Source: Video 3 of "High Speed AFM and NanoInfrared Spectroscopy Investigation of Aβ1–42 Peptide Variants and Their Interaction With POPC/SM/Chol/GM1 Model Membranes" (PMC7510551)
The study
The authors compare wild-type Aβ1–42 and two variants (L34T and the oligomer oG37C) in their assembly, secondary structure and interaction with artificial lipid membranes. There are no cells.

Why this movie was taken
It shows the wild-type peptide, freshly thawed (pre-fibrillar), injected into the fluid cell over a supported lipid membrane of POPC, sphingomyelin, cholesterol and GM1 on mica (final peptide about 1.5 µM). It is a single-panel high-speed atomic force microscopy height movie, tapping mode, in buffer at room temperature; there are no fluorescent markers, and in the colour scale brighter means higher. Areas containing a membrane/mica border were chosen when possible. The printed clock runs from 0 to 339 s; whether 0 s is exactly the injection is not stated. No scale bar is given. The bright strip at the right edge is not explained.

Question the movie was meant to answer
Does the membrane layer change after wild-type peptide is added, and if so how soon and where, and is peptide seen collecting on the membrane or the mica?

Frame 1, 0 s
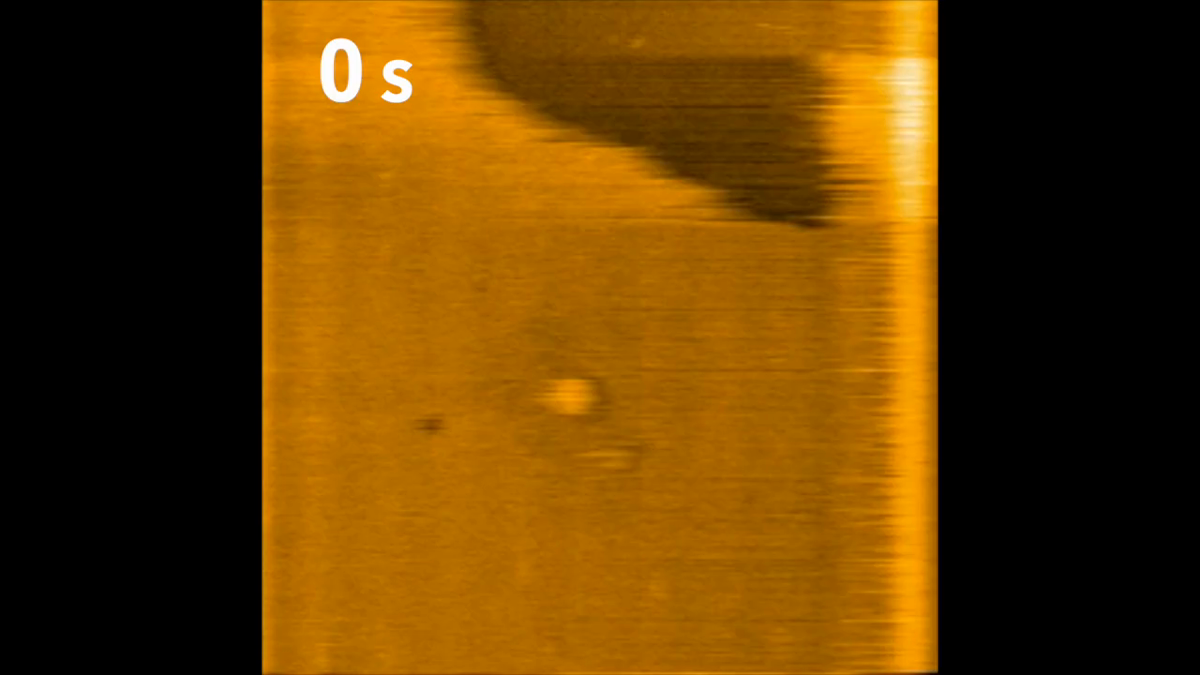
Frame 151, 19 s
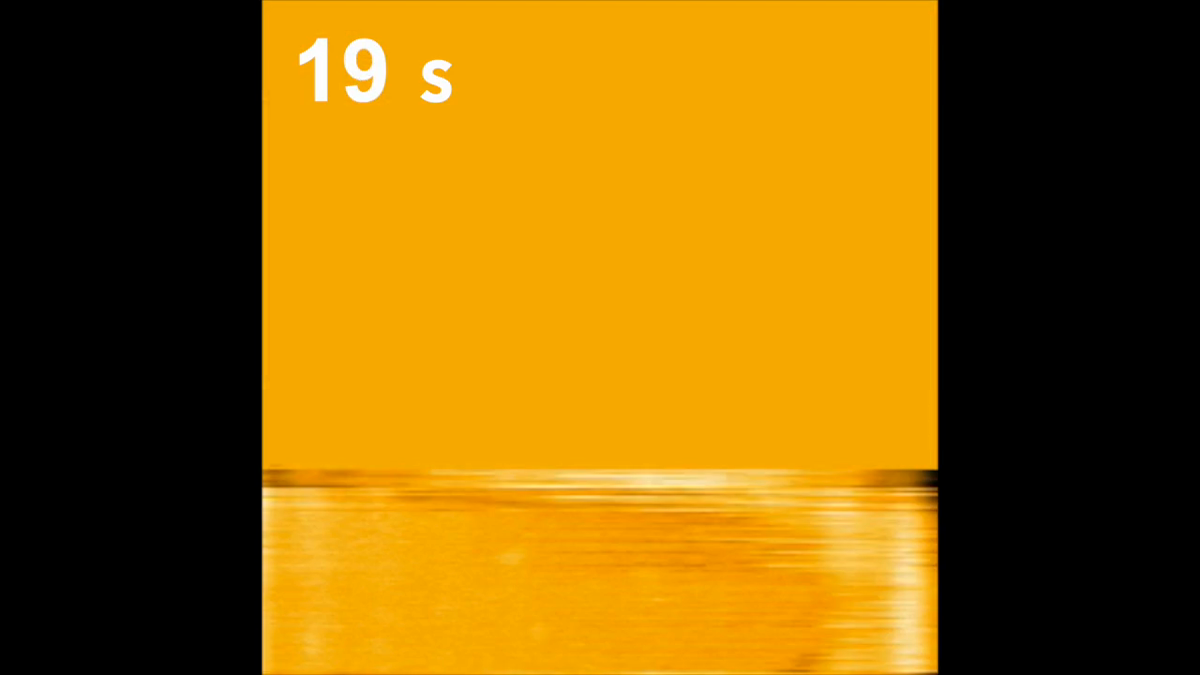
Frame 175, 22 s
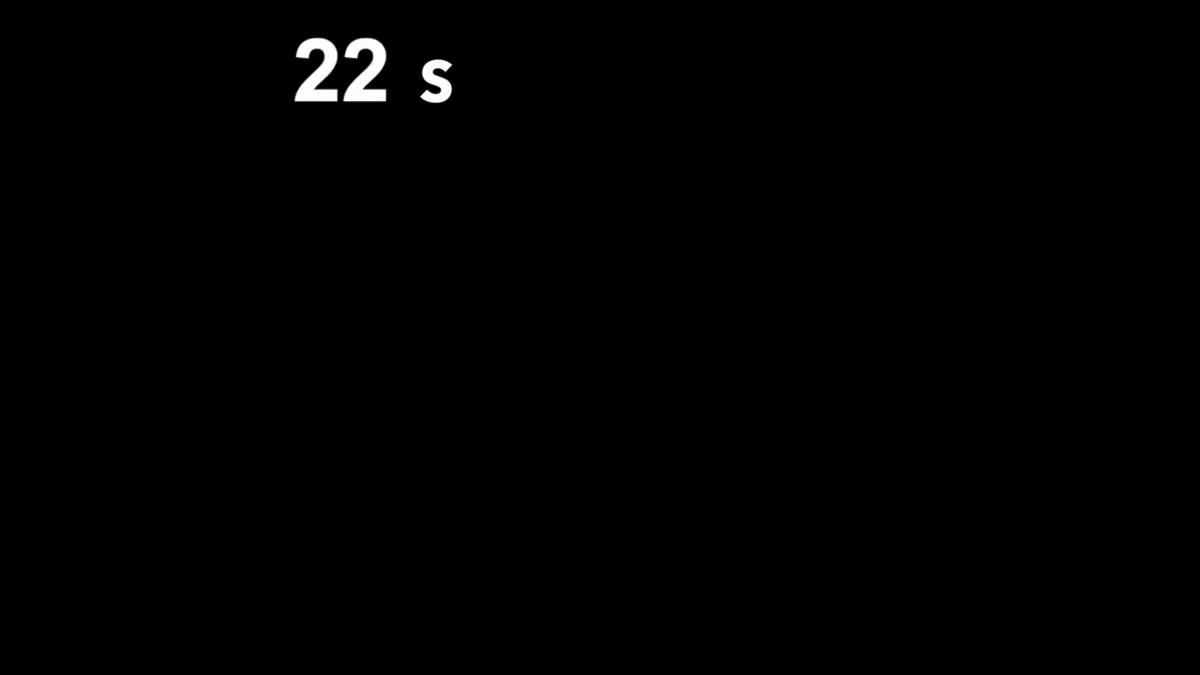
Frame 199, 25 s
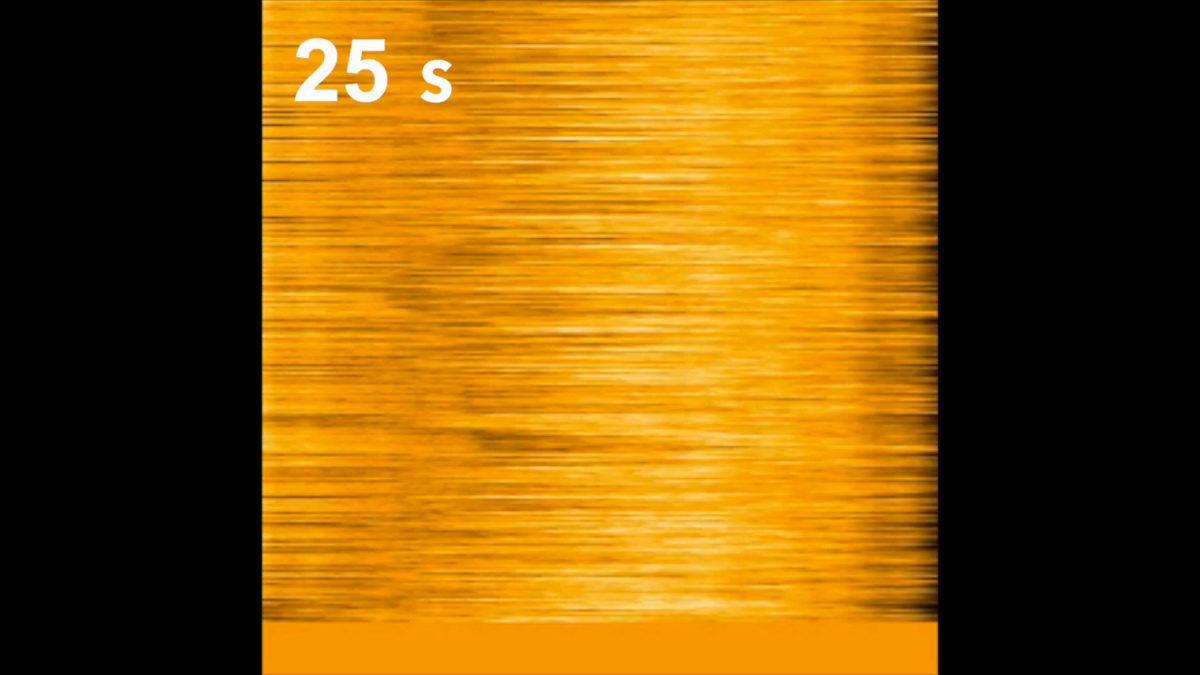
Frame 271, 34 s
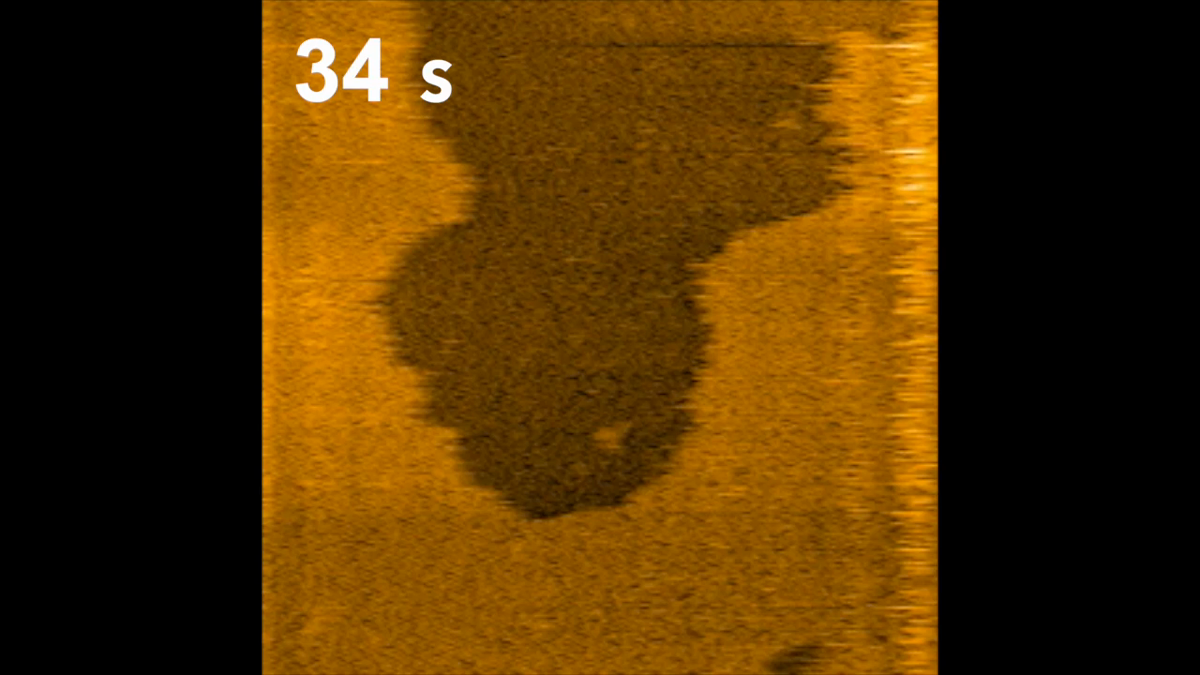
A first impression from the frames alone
The gap outline partly follows the scan frame, including one straight ledge that hardly moves for about two minutes. Seen: when the far end of the first gap comes into view (67-76 s), the gap resembles a rounded rectangle. It spans most of the scan width, with membrane left along both lateral margins. A nearly straight ledge parallel to the scan lines is clear at 67, 76, 106 and 119 s. After allowing for the view shifts, it appears to match the level where the sheet already ended near the scan limit at 34 s, and possibly at 0 s. The bridge between the gaps also crosses the field roughly along the scan lines. Established: edge tension in a fluid sheet has no reason to align with scan axes. Inference: part of the loss, including gaps opened before they came into view, may be the footprint of earlier or current scanning. Stripping by Aβ alone would not predict this. Line levelling can exaggerate horizontal boundaries, but the ledge has a ragged edge and a tab-like corner and moves with the view, so it is probably a real membrane edge.

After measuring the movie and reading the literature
A straight membrane edge that stayed put
One straight edge of a dissolving artificial membrane stayed in place for about two minutes while the opposite edge retreated; bright specks at its ends may have held it, and its line-up with the microscope's scan does not show that the scanning tip removed the membrane.

A supported lipid sheet dissolves over four minutes in this movie. The first reader noticed that one edge of the gap is straight, parallel to the scan lines and nearly immobile, and suspected that scanning had made it. The decisive tests, a rotated scan, a wider view and the stage history, cannot be run from this file.

The ledge is real. Comparing membrane with gap inside each row removes levelling effects, and the step is present in 36 of 36 usable scans to 129 s. It moves with the view and stays within a few pixels of landmarks in the early intervals; its later apparent retreat is mostly scanner stretch shared by mica specks. The left edge meanwhile moves 4-9 pixels per second. The ledge is within 2 degrees of the scan line in 12 of 19 scans up to 77 s, but in only 2 of 17 later ones.

The wider claim, that the outline follows the frame, does not hold. The left edge crosses the frame limit without stopping, the right edge lies well inside the field, and the bridge is tilted 5-9 degrees in 15 of 15 scans. Scan-parallel edge was 7% of the outline at 34-55 s but 17% at 0-13 s, against 11% by chance, a weak measure.

Did scanning strip the membrane? At the ledge the evidence points the other way: in 3 of 3 scans, newly revealed ground just above it keeps 8-11% membrane at the right margin, and ground scanned since 0 s keeps 95-100%. A second gap was already open when first seen. Yet the whole revealed strip, including intact membrane, is only about 56-60% bare, which does not favour my reading, and the area totals are biased by row tilt. Current scanning is therefore unlikely as the cause of this ledge, not excluded for the field. Earlier scanning remains open: the authors scanned areas for ten minutes before injection, though their peptide-free control keeps its border to 997 s.

A simpler possibility is pinning. A bright spot marks the left end in 17 of 17 scans at 65-119 s and behaves like a fixed point; the edge later sags and a speck remains nearby. That it holds the edge is inference: it was faint at 34-37 s, unmeasured earlier, and the right-hand blob is noisy and not in line. Pinned points are known to shape lipid sheets, and edge erosion by peptides is known.

The paper shows the ledge in Fig. 6 without comment and reports edge-led dissolution. I judge this an ordinary held edge in one movie, with its cause untested.

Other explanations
(A) Footprint of scanning during the recording, ~10%. For: ledge parallel to the scan lines in 12 of 19 early scans; taking the whole newly revealed strip, including its ~110 rows of intact membrane, only about 56-60% is bare (arithmetic on) against a measured 62-74% of ground scanned since 0 s. Against: at the ledge the relation is reversed in 3 of 3 scans, with 8-11% membrane at the right margin just above it (new ground) and 95-100% below it (scanned since 0 s); the ledge existed at 0 s; a second gap was already open when first seen at 83-86 s. Area totals are unsafe: row tilt makes bare left margins count as membrane (85% at 77 s, where the gap had already reached the frame edge).
(B) Footprint of an unseen earlier scan ending at the ledge, ~17%. For: the authors scanned areas for 10 min before injection. Against: no offsets given; they report stable membranes, and the border in their Video 1 control stays through 997 s.
(C) Levelling artefact, ~3%. Against: within-row contrast in 36 of 36 scans. It does create tone bands that flatten the look of other borders.
(D) Mica step or other straight substrate line, ~10%. No continuation seen on bare mica, but a subnanometre step would be hidden.
(E) None of these, ~10%.

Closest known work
Nearest: PMC7510551 (opened): same movie, edge-led dissolution and a scanning control. Left over: the straight immobile ledge with end spots, and the check of it against the scan frame.
PMC12735085 (opened, passages): Pep-1 erodes POPC patches from their boundaries on mica. Same: edge-led, detergent-like loss. Different: other peptide; no pinned straight edge in the passages read.
PMC5102442 (opened, passages): simulations and micrographs of double-bilayer ruptures shaped by pinning sites that leave threads. Same: pinned points shape a lipid sheet. Different: upper bilayer of a stack; no peptide, no AFM.
PMC7496922 (opened, passages): the HS-AFM tip can disrupt streptavidin-biotin even under gentle scanning. Same: tip influence is a real concern. Different: no lipid.
PMC7725780 (opened, passages): HS-AFM of daptomycin; the terms searched found nothing on scan footprints.
Scan-sized holes are a familiar AFM artefact (general knowledge); searches found no open paper showing one in this setting.

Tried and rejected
Ledge search at 131-138 s locked on y~300, a different feature. Right-edge detection at 0-13 s locked on the bright strip, x~630. Whole-area bare fractions as a test of scanning: first used by me for the strip inside the gap only (85-88% against 62-74%), then rejected because that strip leaves out intact new membrane and because row tilt biases the left margin. Edge orientation in Video 2 (22% within 10 deg of the scan line) and Video 4 (16%) exceeds 11% without scan-shaped gaps, so row noise or dominant borders affect this measure and it is weak evidence either way. Ledge retreat of 0.4-0.7 px/s is mainly scanner stretch. Loading the other movies at full size ran out of memory.

